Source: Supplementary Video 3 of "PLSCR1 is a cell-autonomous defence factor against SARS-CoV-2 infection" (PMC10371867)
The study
The authors study PLSCR1 (phospholipid scramblase 1), a human protein induced by interferon, and test what it does when SARS-CoV-2 infects human cells. They combine genetic screens, knockouts, entry and fusion assays, and imaging.

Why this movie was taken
It is one of two live-imaging examples that follow PLSCR1 and virus particles in the same cells. The cells are A549-ACE2 (human lung epithelial line carrying the ACE2 receptor); the text says they are PLSCR1 knockouts expressing GFP-PLSCR1. Green is GFP-PLSCR1. Magenta is taken to be mCherry-tagged HIV-1 Gag, marking pseudovirus particles that carry SARS-CoV-2 spike (Omicron); the caption does not state the display colours. Virus was spun onto cells for 30 min at 4 °C, then cells were filmed at 37 °C on a DeltaVision OMX SR. Single panel, 150 frames, about 1 min apart; the printed clock runs from 0:00:18 to 2:29:17. How the clock's zero relates to warming is not stated. Scale bar 10 µm.

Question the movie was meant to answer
Where are GFP-PLSCR1 and the virus particles relative to each other, and does this change over time?

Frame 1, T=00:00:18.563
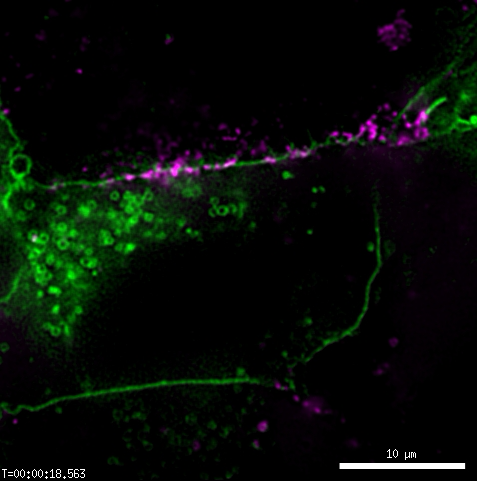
These human lung epithelial cells carry ACE2, the receptor that spike binds, so spike-bearing pseudovirus can dock on their plasma membrane. From other work, fusion then follows once a protease cleaves spike, either at the surface or after endocytosis, where cathepsins act; Omicron often favours the endosomal route. PLSCR1 is an interferon-induced membrane protein, anchored partly by palmitoylation, and the movie asks whether it sits where virus docks or enters.

GFP-PLSCR1 already occupies both sites. It lines the plasma membrane and coats many vesicles, whose hollow rings, mostly just under 1 µm across, place it on the limiting membrane; these are probably endosomes or lysosomes, though no marker identifies them. The large dark area in the central cell is probably its nucleus, which would fit a mostly membrane-bound protein.

Most virus is still at the surface, as expected after cold binding, which permits attachment but largely blocks uptake. Gag-labelled particles crowd one cell edge and overlap PLSCR1 there, while the opposite border, probably a contact with a neighbour, is nearly bare. This overlap could simply reflect virus sitting on PLSCR1-containing membrane rather than recruitment. One Gag spot already coincides with a vesicle, possibly an early uptake event. Gag marks particles, not fusion.

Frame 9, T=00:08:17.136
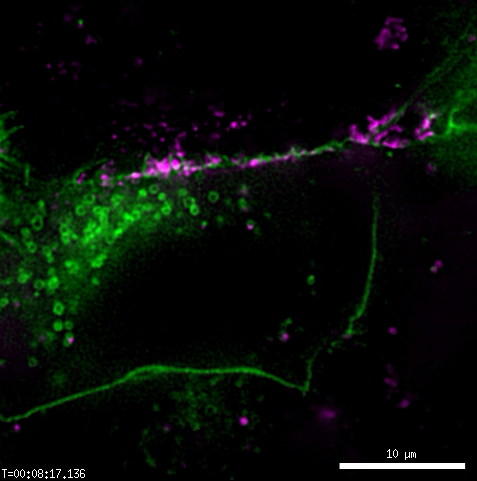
The cell has probably begun taking up virus, while most of the bound load stays at its surface. Small Gag spots now appear inside the border, several touching or overlapping PLSCR1-coated vesicles: one beside the vesicle cluster, others near the virus-loaded edge and across the dark region. Only one such overlap was clear at the start, and others came and went in between. This fits endocytosis resuming in the warmed cell, although no single particle can be followed from membrane to vesicle. Vesicles rearrange between one-minute frames, and a particle above or below a vesicle could mimic cargo.

PLSCR1 keeps its two locations. It shows no clear new build-up under the Gag-rich membrane, so these frames do not show recruitment to docked virus; the protein was already there.

The membranes themselves are active: the neighbour's large PLSCR1-lined ring gives way to finger-like protrusions, probably actin-driven, and the lower border bends to meet the side border at a corner.

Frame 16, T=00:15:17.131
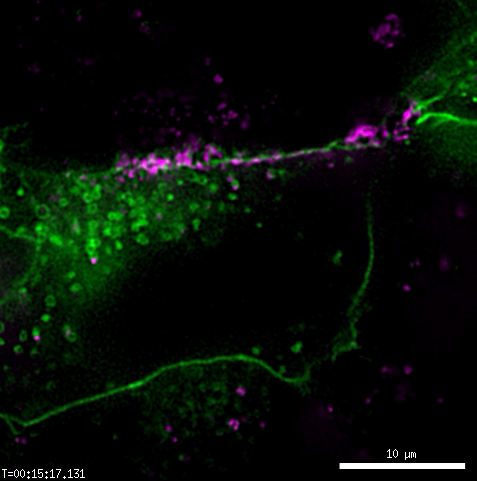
Uptake probably continues, and the cell now carries virus with PLSCR1-coated vesicles rather than only beside them. In the sparsely populated cytoplasm near the corner, one Gag spot and one ring are paired in every frame from 7 to 11 minutes while shifting by up to about 2 µm between frames. With so few vesicles there, they are probably the same particle and vesicle, so chance overlap is unlikely. Near the far end of the vesicle field, Gag also falls inside a ring in successive frames. A bright Gag spot appears among the vesicles bordering the dark region in the last two minutes and now touches one. Others lie just under the virus-loaded membrane. Most vesicles still lack visible Gag, so PLSCR1 on them does not depend on detectable cargo. Whether these particles have fused cannot be told.

The surface load remains heavy, so any uptake removes only a small share. PLSCR1 under it shows no sustained enrichment.

Where the cell meets its right-hand neighbour, the loose Gag network draws into tighter clumps, perhaps as moving membrane gathers bound particles. On the opposite side, the protrusions fade and a PLSCR1-lined membrane already present beneath them becomes more curved, probably a fold or a neighbour's edge.

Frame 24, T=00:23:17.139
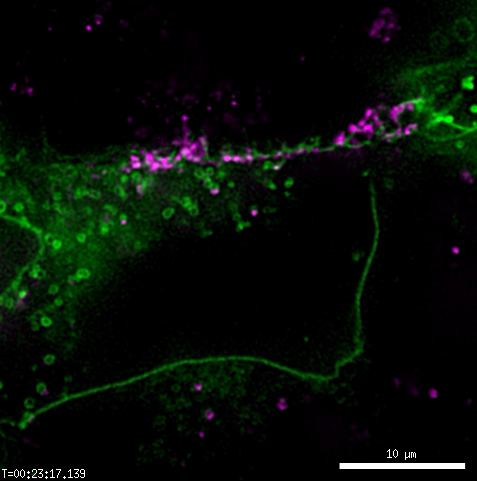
The cell keeps handling a small internal pool of virus while its PLSCR1-coated vesicles redistribute. The dense cluster of vesicles loosens within a few minutes, and more rings now lie beneath the virus-loaded membrane, along the edge of the dark region. This is probably microtubule-based transport, though vesicles leaving the focal plane could contribute.

Gag spots recur among these vesicles. Beside the curved membrane, one or more spots touch or overlap PLSCR1 in every frame from about 16 minutes, most brightly a minute ago. This small group stays within a few micrometres, so it is probably virus held in or against a local set of vesicles, although which spot belongs to which ring changes from minute to minute. The number of such overlaps across the cell does not climb over these minutes, so the frames support carriage in endosomes but not yet growing accumulation. Fusion remains unresolved.

The surface load persists, with PLSCR1 beneath it still not building up. Near the right-hand neighbour, Gag particles spread back into an open, beaded network along PLSCR1-positive membrane, so the earlier tightening was temporary. Membrane motion probably rearranges attached particles there. Elsewhere, the ruffled corner smooths into a nearly continuous, virus-poor border, while bright PLSCR1-rich bodies appear in the right-hand neighbour.

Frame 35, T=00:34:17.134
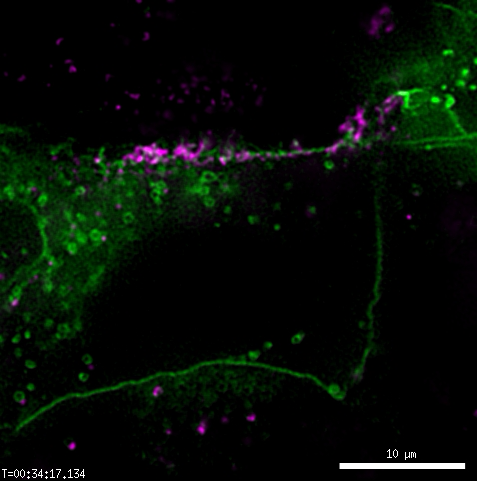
The cell keeps sending PLSCR1-coated vesicles to its far periphery. Rings lie along the virus-poor lower border and around the corner from about 27 minutes, as they did, in greater number, during the first 20 minutes, so this is recurring traffic rather than a new destination. It is probably microtubule-based, although vesicles entering the focal plane would look similar. Some may hold virus: Gag overlaps PLSCR1 at the lower border at 28 minutes and near the side border and corner at 32, each only briefly.

A Gag spot sits on a ring at the margin of the dark region in each frame from 23 to 25 minutes. The spot then stays close by until about 29 while the ring fades or slips aside, so the vesicle may have left focus or parted from it. In the main vesicle field, small Gag spots touch or overlap several rings and dot the area near the curved membrane, somewhat more widely than before. This is consistent with continuing uptake, but the count fluctuates and most rings still lack Gag.

The virus-loaded edge extends short PLSCR1-lined projections, probably actin-driven, with Gag particles scattered among them. The heavy surface load persists without sustained PLSCR1 build-up beneath it. Near the right-hand neighbour, the Gag network contracts again as that cell's membranes rearrange, supporting passive regrouping by membrane motion.

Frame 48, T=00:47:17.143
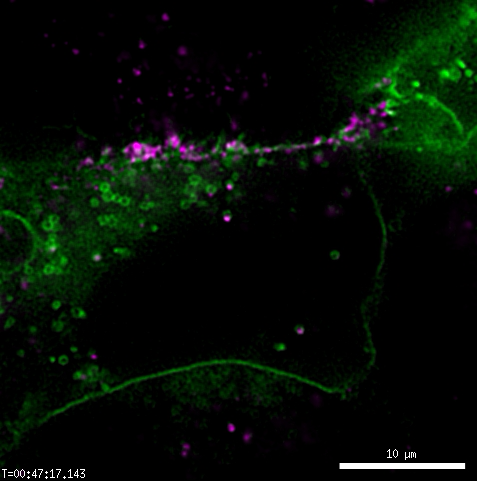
The cell now spreads virus-bearing PLSCR1 vesicles around the dark region. From 36 minutes, a short file of vesicles with Gag among or against them appears along the virus-side margin of that region. Between about 38 and 45 minutes, isolated Gag-bearing rings also cross the thin cytoplasm toward the side border. By the current frame, two isolated rings on opposite sides of the dark region each hold or abut a Gag spot. Chance overlap is less likely there than in the crowded vesicle field, so these are probably endosomes carrying particles, though neither fusion nor their path from the surface is resolved. Other overlaps occur near the curved membrane, but neighbouring rings remain empty.

Because vesicles travel in the outer part of the dark area while its centre stays clear, the nucleus probably fills only that centre, with thin cytoplasm around it.

The virus-loaded edge extends and remodels thin PLSCR1-lined protrusions, consistent with actin activity. The heavy surface load persists, still without clear PLSCR1 build-up, so internalization remains partial.

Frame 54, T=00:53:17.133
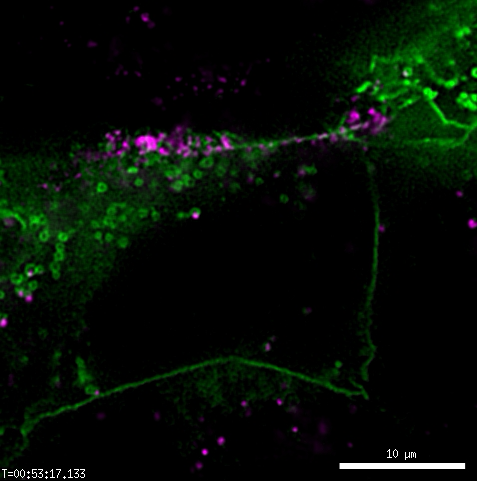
The cell again shows virus travelling with a PLSCR1-coated vesicle, not just crossing its path. At the virus-side margin of the dark region, a Gag spot and a ring stay paired in every frame while shifting by about 2.5 µm, the largest step, about 1.5 µm, coming in the last minute. This is probably the same vesicle throughout, and such co-movement favours endosomal cargo over chance overlap, as with the pair seen near the corner at 7 to 11 minutes.

Other Gag-bearing rings pass through the thin cytoplasm near the side border between 48 and 52 minutes, with Gag in the lumen or displaced to one side. In most vesicles that displacement, about 0.2 µm, points the same way, so it is probably an offset between the two channels and is not evidence that particles are held against the limiting membrane. Docking, fusion and leftover Gag look alike here. Empty rings persist alongside them.

The right-hand neighbour also shows Gag against a PLSCR1-rich vesicle in the last two minutes, while its membranes refold into angular strands. The heavy surface load remains, with no clear PLSCR1 build-up beneath it.

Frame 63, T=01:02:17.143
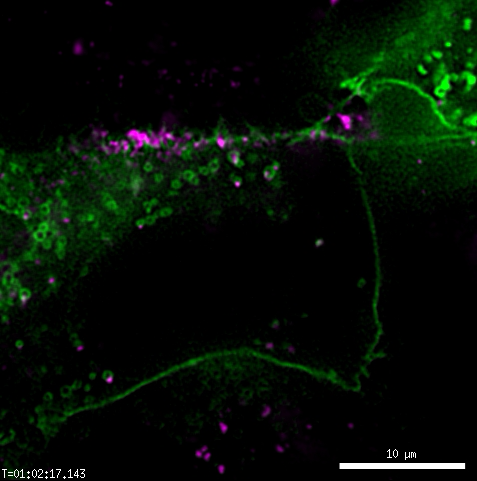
The cell now holds virus-associated PLSCR1 vesicles in several separate regions at once, so uptake probably continues. Beneath the right part of the virus-loaded edge, a cluster of rings carries Gag at 54 minutes. By now several rings there bear Gag, one with two spots. Another Gag-bearing ring sits above the lower border, where small vesicles have gathered, and a compact PLSCR1-Gag overlap lies in the thin cytoplasm. The pair followed earlier is recognizable at 54 and 55 minutes but then cannot be traced with confidence, so these may be new or redistributed carriers. Many rings remain empty, and docking still cannot be told from fusion.

The right-hand neighbour smooths its angular strands into one nearly continuous PLSCR1-lined arc by about 59 to 61 minutes, probably through membrane retraction or unfolding. The Gag network beside it stays loose until about 60 minutes, then condenses into a tighter clump. The main surface load persists without clear PLSCR1 enrichment.

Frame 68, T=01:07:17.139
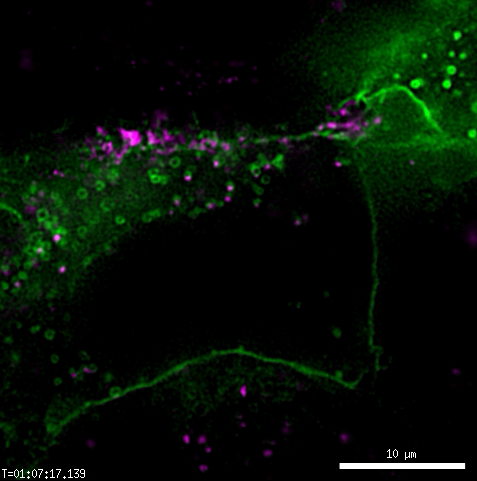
The cell now shows Gag on more of its PLSCR1-coated vesicles beneath the right part of the virus-loaded edge, so uptake probably continues. At about 65 minutes several rings there carry a spot, and in the next two minutes a loose row of Gag spots, many touching PLSCR1, lines the virus-side margin of the dark region. Small PLSCR1-Gag pairs also appear in the thin cytoplasm toward the side border, but they move too far between frames to follow. Many rings remain empty, and fusion remains unresolved.

Some vesicles under the edge now look angular or elongated, perhaps tubulating, fusing or simply pressed together.

In the right-hand neighbour, clustered PLSCR1-rich vesicles disperse. Two lie against its arc at about 65 minutes, with no visible merging, and the arc narrows to a peak. The tight Gag clump loosened within a minute and stays spread along PLSCR1-lined strands, again suggesting passive regrouping. The main surface load persists without clear PLSCR1 enrichment.

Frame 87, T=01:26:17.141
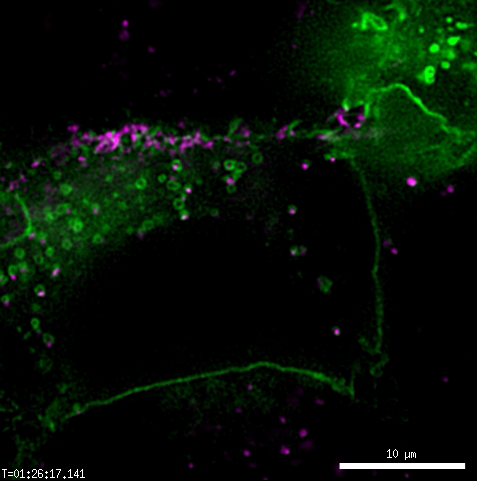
The cell now spreads virus-associated PLSCR1 vesicles through the thin cytoplasm between the probable nucleus and the side border. A loose file of rings forms there by about 83 minutes, and in the current frame several of its members carry Gag. Microtubule-based transport probably distributes them, though focal shifts could contribute, and docking still cannot be separated from fusion.

The pool of Gag-bearing rings varies from minute to minute, from about four to fifteen in view, and is among its largest in the last two minutes. Beneath that variation it has grown: Gag now accompanies about a fifth of the visible rings, against roughly one in fourteen during the first quarter hour, and several times more often than chance alignment would give. This supports net uptake, although empty rings leaving the focal plane also raise the share. Vesicles beneath the virus-loaded edge are again mostly round, so their angular shapes were transient.

The surface Gag band remains heavy, without clear PLSCR1 enrichment. In the right-hand neighbour, PLSCR1-rich vesicles cluster and redistribute, some compartments look elongated or folded, and Gag particles gather around a PLSCR1-bordered gap, probably as membrane folds move beneath them.

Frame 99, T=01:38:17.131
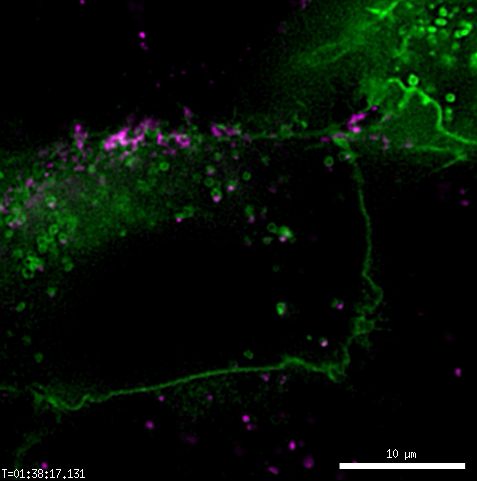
The cell keeps its virus-associated PLSCR1 vesicles moving through the thin cytoplasm without a steady gain in number. Gag-bearing rings cluster there at about 90 minutes, look sparser two minutes later, line up in a short file at 96 and are scattered again by 98. This probably reflects microtubule-based traffic plus focal shifts. Docking and fusion remain indistinguishable.

The surface Gag band breaks into coarser clumps with gaps, probably because moving membrane regroups particles; uptake could contribute. PLSCR1 shows no clear enrichment beneath it.

The virus-poor side border stays fairly smooth until about 94 minutes, then crumples into PLSCR1-lined folds and short projections as the lower border joins it at the corner, probably through actin remodelling. The curved membrane opposite disappears by 90 minutes.

In the right-hand neighbour, the Gag-lined gap becomes two, with Gag between them at 94 minutes, then largely closes as the arc kinks. PLSCR1-rich vesicles repeatedly touch that arc without visible merging.

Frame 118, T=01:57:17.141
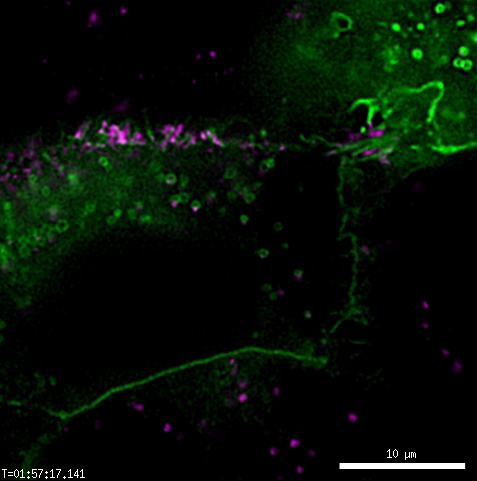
The cell pulls in two of its borders and keeps shuttling its virus-associated PLSCR1 vesicles. Its crumpled side border largely smooths by about 108 to 111 minutes, except near the corner, then ruffles again and shifts inward by about 1 µm. The lower border bows inward as a smooth arch, and by now a gap separates the two at the corner. Actomyosin tension with local loss of contact is probable, although the junction may have left focus.

The dark region, probably the nucleus with thin cytoplasm, extends about 2 µm further into the original vesicle field, which has thinned to well under half the rings seen there in the first minutes. The cell may be shifting its nucleus, though a change in focal plane could contribute.

Gag-bearing rings file along the margin of the dark region at 101 minutes, cluster beneath the virus-loaded edge at 108, and are scattered through the thin cytoplasm now, some empty. This shows redistribution without further accumulation; fusion remains unresolved.

The surface Gag band stays heavy, now interspersed with short PLSCR1-lined projections, without clear enrichment. In the right-hand neighbour, the arc sharpens, then broadens and detaches at its base. The Gag-lined gap reopens, so its closure was temporary, and the Gag clump is drawn out along newly parallel PLSCR1-lined strands, again probably carried passively by moving folds.

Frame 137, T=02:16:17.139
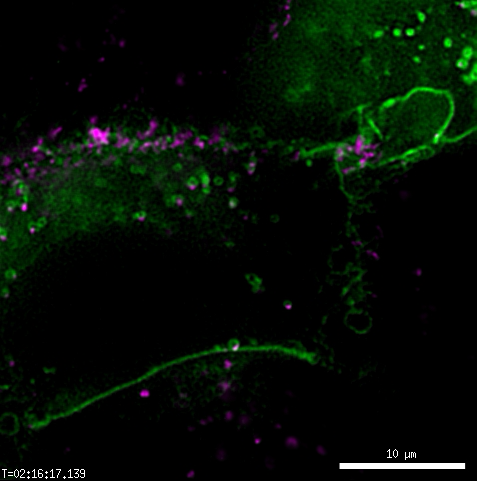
The cell still moves virus-associated PLSCR1 vesicles through its thin cytoplasm. They form a file beside the probable nucleus at 123 minutes, cluster between about 127 and 131, then thin out. A Gag-bearing ring lies against the lower border at 133 and 136 minutes, probably the same one lingering there. The number of Gag-bearing rings in view stays about level, but fewer empty ones remain, so Gag now accompanies roughly a third of the rings. That is persistence of loaded vesicles rather than a fresh gain, and empty ones may simply have left focus. Fusion remains unresolved, and the surface load shows no clear PLSCR1 enrichment.

The already ruffled side border breaks up from about 123 minutes into a broad band of PLSCR1-lined folds. A few Gag spots, nearly absent from this border for most of the movie, now lie among the folds or just outside them, so loosened membrane may expose sites that a tight contact had shielded, or a neighbour may carry them in. Virus-free rings about 2 µm wide appear near the corner at 130 and at the band's lower end now, possibly blebs, macropinosomes or looped folds.

In the right-hand neighbour, a similar ring on the arc shrinks and vanishes by about 124 minutes, through merging or unfolding, and the arc rounds into a lobe. A Gag spot, probably one particle, shifts down to the arc's base and overlaps PLSCR1 there, while the drawn-out Gag regroups into a compact clump.

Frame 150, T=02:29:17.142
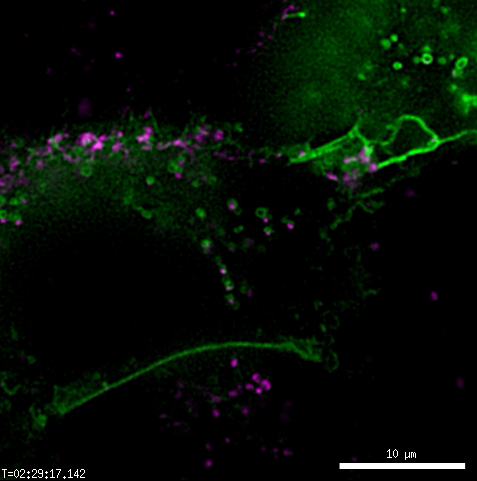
The cell ends the movie still carrying virus in PLSCR1-coated vesicles. Gag-bearing rings repeatedly form a file beside the probable nucleus, at 140, 145 and 149 minutes, while others scatter toward the side border. This probably reflects microtubule-based traffic along recurring routes. Over a third of the rings still in view carry Gag, but few rings are left in the original vesicle field, where the dark region now reaches the edge of view. A Gag-bearing ring stays near the lower border until about 140 minutes, with only a Gag spot visible there at 142, so its fate is unclear.

The surface Gag band remains after nearly two and a half hours, although it has become patchy toward the right-hand neighbour. PLSCR1 along it is no brighter relative to the bare lower border than at the start. Overall, the movie supports PLSCR1 being present where virus docks and on vesicles that carry it, rather than recruitment to particles; it cannot show whether PLSCR1 blocks fusion.

The side border's folds loosen into fainter fragments, with rings of about 2 to 3 µm still appearing near the corner. In the right-hand neighbour, the lobe narrows sharply by about 140 minutes, and adjacent strands form an angular PLSCR1-lined fold around the Gag clump, probably through cortical remodelling. Gag recurs at the lobe's base, suggesting particles held there.

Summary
PLSCR1 sits on this lung cell's plasma membrane and on the limiting membranes of vesicles, probably endosomes or lysosomes, placing it on both surfaces where spike-driven fusion could occur. At 0:00 virus crowds one cell edge and only one Gag spot clearly coincides with a vesicle. From the first minutes Gag spots appear at PLSCR1 vesicles, probably because warming allows endocytosis. One spot and ring stay together near the corner from 7 to 11 minutes, and another pair moves about 2.5 µm together between 47 and 53, the best evidence for carried virus. Gag-bearing rings in view rise from about five per frame in the first half hour to about nine by 75–90 minutes, then hold. Because empty rings become fewer, the share carrying Gag grows from about 7% to over a third. Vesicles repeatedly regroup, probably along microtubules, and the original vesicle field thins as the dark region, probably the nucleus, extends into it. Much virus stays outside, in a band that becomes clumpier and patchier. The side border crumples from about 94 minutes, partly recovers, and is fragmented by 149, while the right-hand neighbour's membranes refold throughout.

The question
The movie answers partly. PLSCR1 and virus share two places: the virus-loaded plasma membrane from 0:00, and internal vesicles, increasingly over the first 75–90 minutes. Overlaps exceed those expected from chance alignment about three- to seven-fold, and the companion movie of other cells shows a similar rise in share. PLSCR1 under surface virus does not brighten relative to the bare lower border, and many rings lack Gag, so it appears to be there already rather than recruited. Contrast seems to be reset in every frame, so absolute amounts cannot be compared over time, and vesicles leaving focus could inflate the rising share. No particle was followed from membrane to vesicle, vesicles are unidentified, and Gag cannot show fusion or its inhibition. Gag often looks displaced to one side of its ring, but the displacement mostly points the same way, so it is probably an offset between channels rather than docking.

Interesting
1. Gag-bearing rings hold steady after about 80 minutes while empty rings become scarcer. Loaded vesicles may persist because particles neither fuse nor are quickly degraded, or empty ones may have left the focal plane. The rising share is fairly sure, the cause unsure. Test with volumetric imaging, a content-release reporter, lysosomal markers, PLSCR1-deficient cells and spike-less particles.

2. PLSCR1 vesicles crowd one side of the probable nucleus at 0:00; that field thins markedly by 149 minutes as the dark region's margin advances more than 6 µm, while the smaller population on the other side stays about level. The cell may be repolarizing or migrating; focal drift could contribute. Moderately sure of the shift. Test with nuclear, endosomal and microtubule markers, nocodazole and uninfected controls.

3. Virus loads one edge heavily while the side and lower borders stay nearly bare, but a few Gag spots appear among the side border's folds once it breaks up, from about 120 minutes. Tight contacts may exclude particles, or ACE2 may be unevenly distributed. The pattern is sure, the cause unknown. Test by labelling ACE2 and junctions, and by adding virus after opening contacts with calcium chelation.

